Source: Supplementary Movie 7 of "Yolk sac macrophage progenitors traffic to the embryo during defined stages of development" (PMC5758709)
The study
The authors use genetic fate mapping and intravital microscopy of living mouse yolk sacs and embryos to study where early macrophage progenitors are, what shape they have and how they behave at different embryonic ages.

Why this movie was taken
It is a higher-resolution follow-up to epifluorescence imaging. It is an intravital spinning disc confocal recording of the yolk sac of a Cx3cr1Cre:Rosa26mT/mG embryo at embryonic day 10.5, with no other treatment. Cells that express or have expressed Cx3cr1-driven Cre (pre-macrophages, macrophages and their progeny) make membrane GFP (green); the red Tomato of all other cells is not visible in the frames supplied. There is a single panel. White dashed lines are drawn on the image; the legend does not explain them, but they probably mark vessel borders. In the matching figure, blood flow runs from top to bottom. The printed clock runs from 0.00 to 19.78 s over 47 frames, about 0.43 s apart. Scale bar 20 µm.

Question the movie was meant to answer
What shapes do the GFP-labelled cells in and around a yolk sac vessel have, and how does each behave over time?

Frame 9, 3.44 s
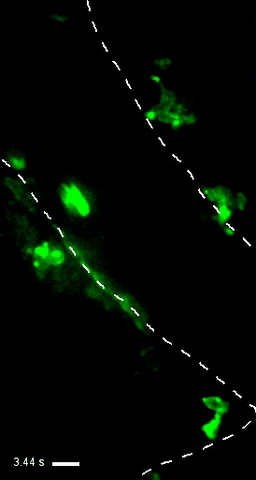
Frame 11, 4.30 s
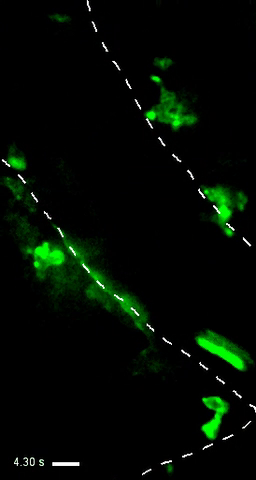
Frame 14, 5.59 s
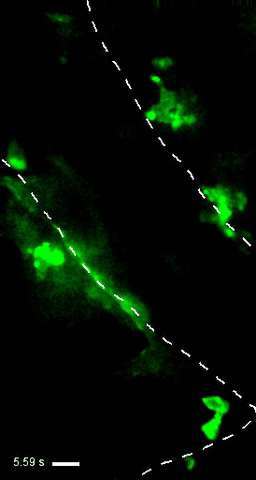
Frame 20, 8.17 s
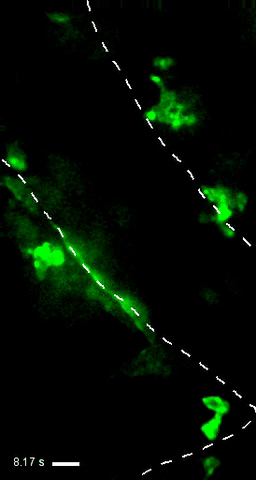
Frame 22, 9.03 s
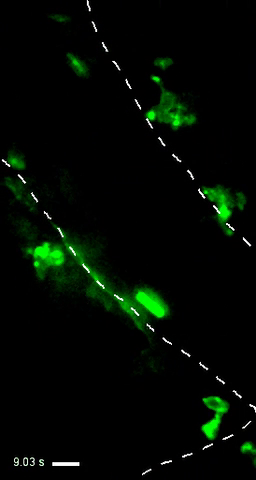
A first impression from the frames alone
Small cell shows tail, release, jump and lasting arrest. The cell moves in steps. While held it shows a thin trailing tail (around frames 17-20), which largely disappears as it jumps forward (frames 21-22). It then creeps and holds to the end, even as the main vessel surges at frame 43. Tether formation, tether rupture and firm adhesion would give this order, so it may be an early arrest of a circulating Cx3cr1-lineage cell. Lodging in slack flow, or a second cell mimicking the tail, is also possible, and the final site is cut by the edge of view.

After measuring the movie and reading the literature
Drifting embryo cell stops beside a vessel junction
In a side channel of one living mouse yolk sac, one of two labelled cells seen drifting through came to a stop for about 10 s; its earlier pause overlaps a lull in the pulse, and whether it stuck to the wall was not tested.

What cannot be tested comes first. This movie has no plasma tracer, visible wall label, depth stack, adhesion block or cardiac record, so neither tether rupture nor firm adhesion can be shown. The one general test of flow as the driver, displacement against a pulse proxy, did not support it (rho 0.55, p 0.08; over a longer span 0.22, p 0.39).

What is seen is real, in one cell. It enters a side channel at the bottom of the field, holds for four frames, moves 15 px, creeps, covers 41 px in two frames and stops near the right edge. Nothing was there before frame 22. It remains to frame 47, almost still for the last 7.7 s, partly cut by the edge. A tapered process is visible in frames 17-20 but runs off the frame.

The tether reading is weak. Fixed tissue flickers less in frames 13-20 than in any of the 25 windows that do not overlap them (SD 0.018 against at least 0.061), and the main vessel is nearly empty in 9 of 9 frames from 12 to 20, against 11 of 38 elsewhere. Flicker and traffic return at frame 21, when the cell jumps, so returning flow could release it without a bond breaking. This coincidence was picked after looking. It is also incomplete: only 2 of 4 large moves match an above-median proxy change, one falls within the lull, and a streak in the main vessel still travels about 88 µm/s then. Flow is a plausible cause of the hold and jump, at about even odds.

A second cell on the same route slows by 25, 13 and 3 px per frame without a tail. Thus 2 of 2 cells slow there, 1 of 2 shows a tail and 1 of 2 is seen to stop. The tail could equally be a trailing partner or one cell turning through the optical section.

The stop outlasts later pulses, and faint fragments seem to pass the cell at frames 38-39, one of them seen only by eye. Adhesion is somewhat more likely than lodging, but inferred.

Lasting stops recur in 2 of 4 other movies (3 cells), after gradual slowing; hold-and-jump and tail recur in 0 of 4. The source paper already reports rolling, re-adhesion and attachment, and its figure of this movie crops this channel out. Tether microjumps are known in neutrophils and arrest at bifurcation tips in tumour cells. What remains new is one confocal example with an unexplained tail.

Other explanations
1. Tether, rupture, jump, firm arrest (about 10%). For: trailing process, then jump and stop, 1 of 1 cell with a tail; flow was slower but not absent in the lull, so a process could still bear load. Against: jump coincides with pulse restart; the tail tip moves with the body (cut by frame edge); the longest tail appears with a move (f17), not in the f13-16 hold; the tail may persist as the dim spot. Needs: anchor in view, faster imaging, adhesion block; none can be run.
2. Passive lodging in slack flow at the channel tip (about 40% for the final stop). For: site beside the wedge tip, low speeds, second cell slows too. Against: faint fragments seem to pass within about 15 µm; position steady under later proxy changes.
3. Second cell or trailing partner as the tail (about 30%). For: two lobes f18-20, separate dim spot after arrival. Against: two rings never resolved.
4. One tumbling or out-of-plane membrane-labelled cell as the tail (about 35%). For: mask changes from 28 to 171 px; second cell changes from blob to ring. Against: a tapered process is hard to get from a sphere.
5. Drift or display artefact (under 3%): static regions stable in f1-37.

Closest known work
Nearest: PMC5758709 (opened, source): rolling, transient re-adhesion and attachment of the same cell type at E10.5. What is left as new: one further cell, at confocal resolution, with a tail-like process and a stop beside a channel tip, neither described there in the passages read.
PMC4928115 (opened): neutrophil tethers 2-30 µm on P-selectin; breakage gives forward microjumps. Same order of events; differs in cell, shear and frame rate.
PMC8636484 (opened): tumour cells arrest at the low-velocity carina of bifurcations. Similar geometry; blood mononuclear cells did not arrest.
PMC7858264 (opened in passages): fetal yolk-sac imaging guide; some rolling and adherent neutrophils without stimulus. Different cells.
PMC3656870, PMC8230032: search abstracts only (monocyte and neutrophil tethers). PMC3713423 (yolk-sac leukocyte recruitment): could not be opened.

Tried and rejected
Flow gating of every step: tested, not supported (2 of 4 moves; rho 0.22-0.55, p 0.08-0.39). Complete flow stop in the lull: rejected, a streak still moves. Drift in f1-37. Final object already present but unseen: zero signal f1-21. Moving tail tip as proof against an anchor: only suggestive, tip cut by the frame. Stepwise slowing as a feature of Movies 3 and 6: withdrawn, those cells slow gradually. Focus change as the cause of Movie 3's two new spots: rejected, the cells are seen arriving.

